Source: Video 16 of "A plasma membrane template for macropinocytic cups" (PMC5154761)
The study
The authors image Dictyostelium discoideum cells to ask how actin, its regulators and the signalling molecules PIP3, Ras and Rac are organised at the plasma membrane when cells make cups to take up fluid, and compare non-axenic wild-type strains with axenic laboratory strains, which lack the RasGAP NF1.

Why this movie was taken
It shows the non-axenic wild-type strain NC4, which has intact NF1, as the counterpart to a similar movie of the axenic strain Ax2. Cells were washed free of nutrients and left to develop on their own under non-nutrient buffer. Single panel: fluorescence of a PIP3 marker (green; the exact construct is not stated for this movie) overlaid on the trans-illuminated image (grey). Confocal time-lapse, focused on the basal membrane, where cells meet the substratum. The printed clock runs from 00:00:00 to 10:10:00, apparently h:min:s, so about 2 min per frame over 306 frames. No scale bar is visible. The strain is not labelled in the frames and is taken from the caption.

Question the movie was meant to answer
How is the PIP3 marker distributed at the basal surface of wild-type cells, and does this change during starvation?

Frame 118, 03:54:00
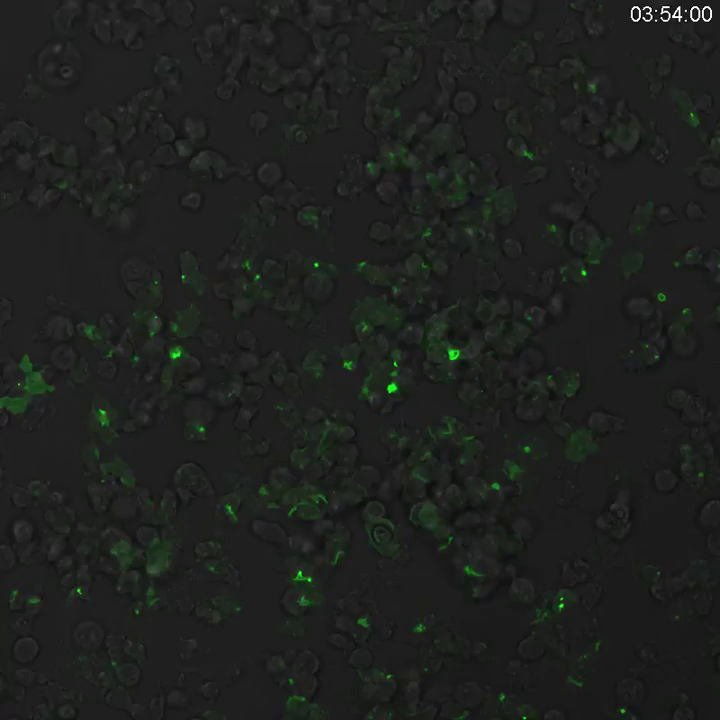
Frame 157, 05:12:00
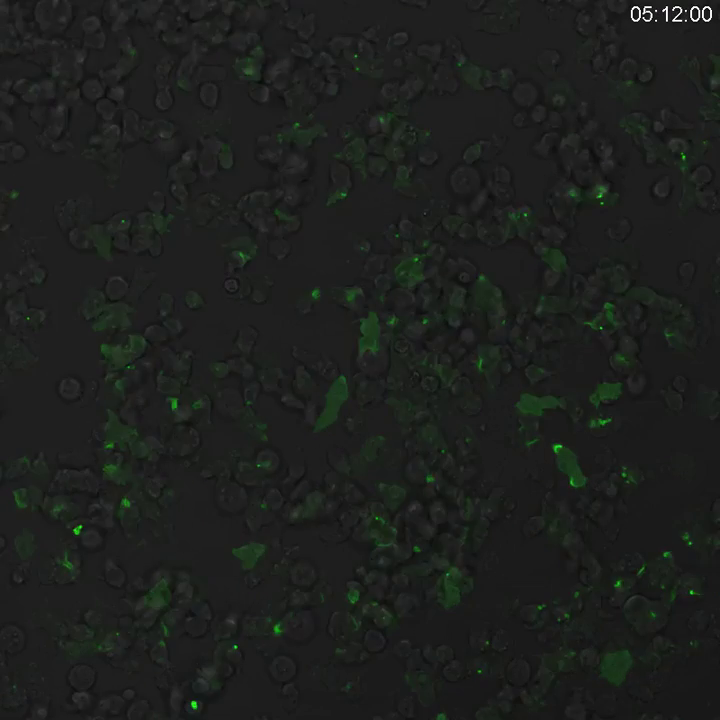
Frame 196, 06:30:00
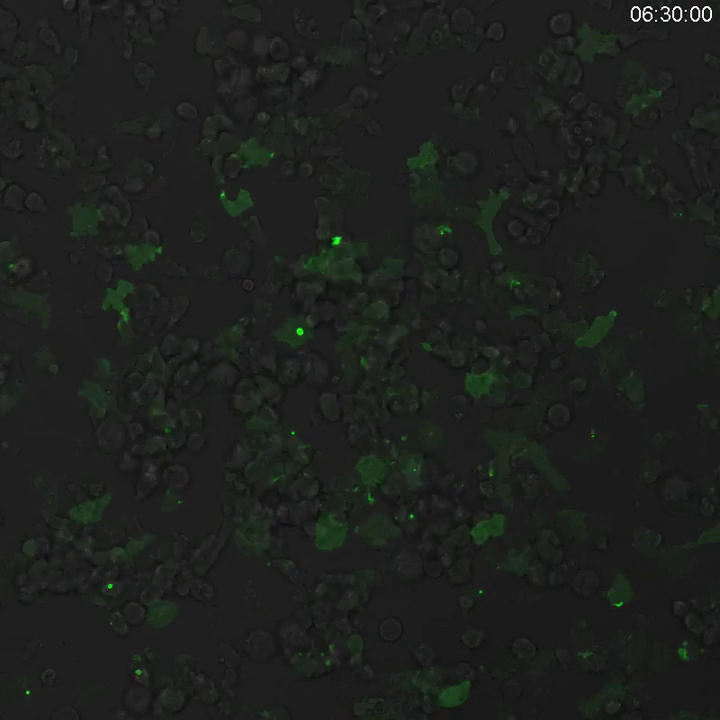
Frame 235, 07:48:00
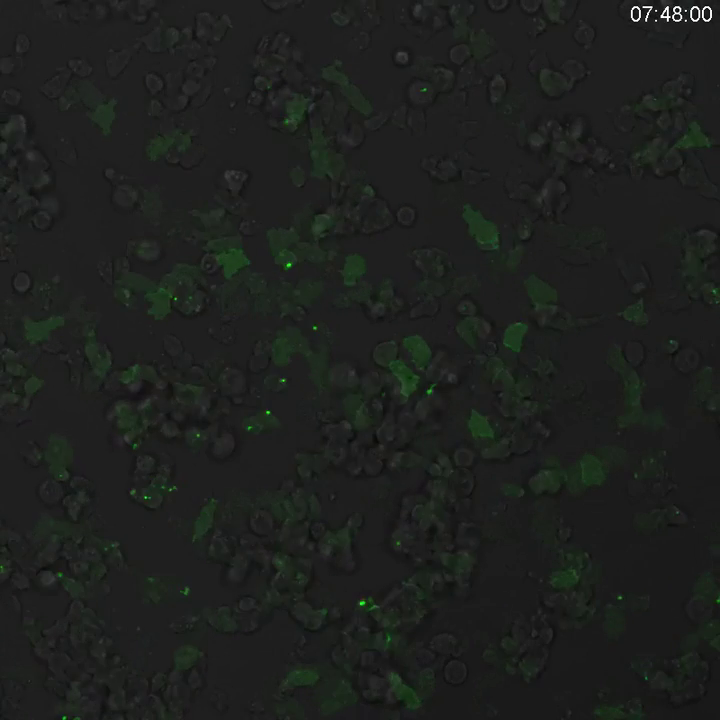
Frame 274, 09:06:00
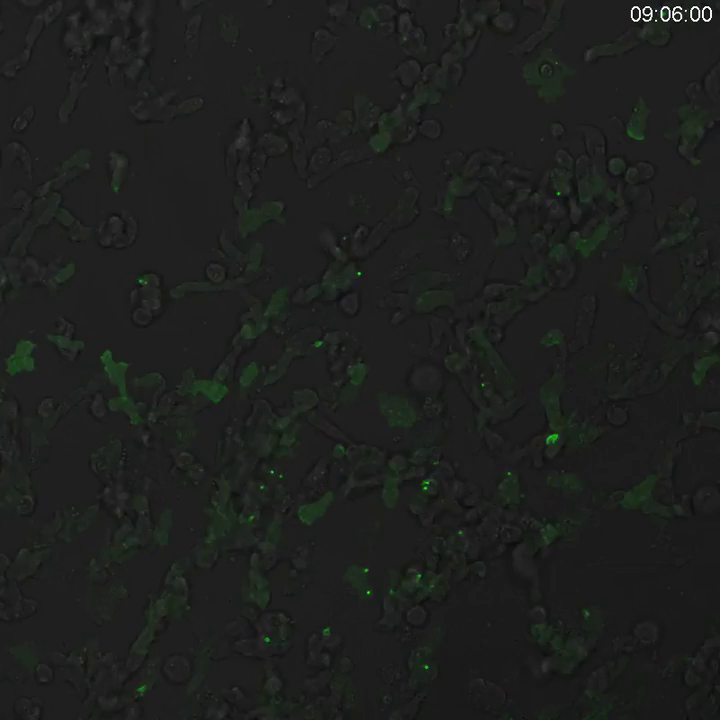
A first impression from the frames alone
Basal PIP3 domains decline hours before streaming, while labelled footprints stay broad. Seen: earlier notes count about 50 bright lines and spots per frame in the first 80 min, about 15 by 6.5 h and about 9 by 7–8 h. Over the same period labelled footprints become flatter and dim only slightly. Branching files become widespread only around 9 h. Known: starved cells take up less fluid after several hours. Inference: starvation shuts down the Ras/PI3-kinase domains themselves before cells visibly polarise into streams, in a strain with intact NF1. Slow focus drift remains the main rival.

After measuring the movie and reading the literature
Wild-type amoebae lose PIP3 spots before streaming
In one movie of starving wild-type amoebae, bright patches of the membrane signal PIP3 stay about equally dense for some four hours, then fall about fivefold by seven to eight hours, before the cells line up into streams, while the cells' flat contact areas stay visible.

The main gap comes first: focus was not shown to be held, and Ras, fluid uptake and replicates are missing. What follows concerns one movie of one field.

Amoebae of the wild-type strain NC4 were washed of food and filmed at their lower surface for ten hours. Early on, labelled cells carry small bright rings, spots and lines of the PIP3 marker at their edges and where cells touch. The first reader said these become rare hours before streaming while flat footprints persist. That holds.

Counting corrects the shape of the decline. In about the first three hours, raw counts fall mainly because less labelled footprint is in view; density stays near 12 domains per 10,000 pixels to frame 120. It then falls to 2.5 in frames 200-239, while footprint area grows by about 40%. Among footprint views of similar brightness and adequate sharpness, those bearing a domain go from 0.75 of 160 to 0.15 of 132. There is a small rebound afterwards, to 0.22 of 125. Brightfield alignment rises only after 8 h, so domains go first and streams come later.

Dimming by the measured 20% leaves density unchanged, and blur that matches late edges removes only about a tenth of domains. All four quadrants decline. Against this, footprint edges soften and brightfield sharpness drops over the same hours. A slow focus shift toward the glass, or real flattening, would also show more footprint and fewer cups above it. Short-term changes do not behave as that rival predicts, but slow changes are uninformative. I leave it at about one in four.

The mechanism is untested. Fewer domains may mean a starvation programme, or simply no bacteria left to engulf, and the 2-min interval cannot tell rarer from shorter-lived. No significant periodic signal ties the fall to cAMP pulses.

The source paper uses this movie to show that large basal waves are absent and plots a time course only for Ax2; Figures 5 and 7 add none for NC4. Ax2 in Video 15 also loses its domains before streams, but normalised to footprint it does so about 1.5 h later, so I withdraw any claim of a common clock. Reduced uptake in starved axenic cells is established, and wild-type cells are reported to shut down feeding when starved. The most relevant paper, Williams and Kay 2018, could not be opened and may already contain this. The finding is best taken as one wild-type example of a known shut-down.

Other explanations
1. The focal plane moves, or cells flatten, toward the glass, so footprints broaden while cups higher up leave the section: about 25%. For: footprint area rises as domains fall; edges soften (sharpness 0.206 to 0.168; gradient 2.4 to 1.5); brightfield sharpness falls and correlates with counts (rho 0.86 overall, 0.71 in frames 136-235, 0.33 after detrending). Against: matched views still lose domains; quadrants fall together; brightfield texture off the labelled cells barely changes (3.0 to 2.8). A test of the rival's prediction that frames with more footprint have fewer domains found the opposite at short time scales (rho +0.31 to +0.39 in about frames 100-238) but nothing at the longest scale (0.13 and -0.11, not significant). Counts scale with area anyway, so this is weak. Slow z-drift is not excluded.

2. In-plane blur: under 5% as sole cause. Blur of 0.7 px leaves 43 of 48 domains in frames 100-135; late frames have 18. Reaching 18 needs sigma 2 and softer edges (0.134) than seen (0.166-0.168).

3. Dimming: about 5% as sole cause. Scaling to 0.8 leaves 32 of 48 domains but shrinks footprint by a third, leaving density near 20 against 5.1 late. It can contribute to the raw fall.

4. Fewer phagocytic cups because leftover bacteria run out: an alternative meaning of a real fall; untested.

5. cAMP pulsing as cause: untested; frame-to-frame change shows no significant periodicity in 5 of 5 windows (p 0.07-0.95).

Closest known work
Nearest opened: PMC10056890 (passages). Starving Ax2 at 6 h take up less fluid by macropinocytosis; it cites Smith et al. 2010 (about 80% suppression starting 1 h into starvation) and Katoh et al. 2007 (about 50% less phagocytosis at 6 h, almost none at 8 h). Same direction; differs in measuring uptake, in axenic cells. What is left as new is only a time course of small PIP3 domains in one NC4 movie.

PMC5154761 (source, opened): rise and fall of basal PIP3 patches in Ax2, large waves; small NC4 domains not followed in time.

PMC4374526 (opened, passages): wild-type DdB shuts down endocytic feeding after overnight axenic incubation, described as part of a starvation response; PH-marker domains at wild-type macropinosomes; no time course to aggregation.

PMC6304742 (opened, passages): patches in starving cells treated as macropinocytic; no decline in the passages read.

PMC5897714, Williams and Kay 2018, 'The physiological regulation of macropinocytosis during Dictyostelium growth and development': not available, title seen in reference lists. It may contain this result. Hao et al. 2024 (title) not opened.

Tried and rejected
Raw counts alone: they mix early loss of footprint with later loss of domains. Dimming and in-plane blur: simulated, rejected as sole causes. Lamp drift: brightfield level oscillates between about 29 and 30.8 but counts do not follow it over the movie (rho 0.07; 0.28 in frames 136-235). Saturation: about 26 saturated pixels per early frame. cAMP-like periodicity: not significant. A shared clock with Ax2, which I had favoured: withdrawn after normalising Ax2 to footprint. First measurement script printed nothing and was rewritten.

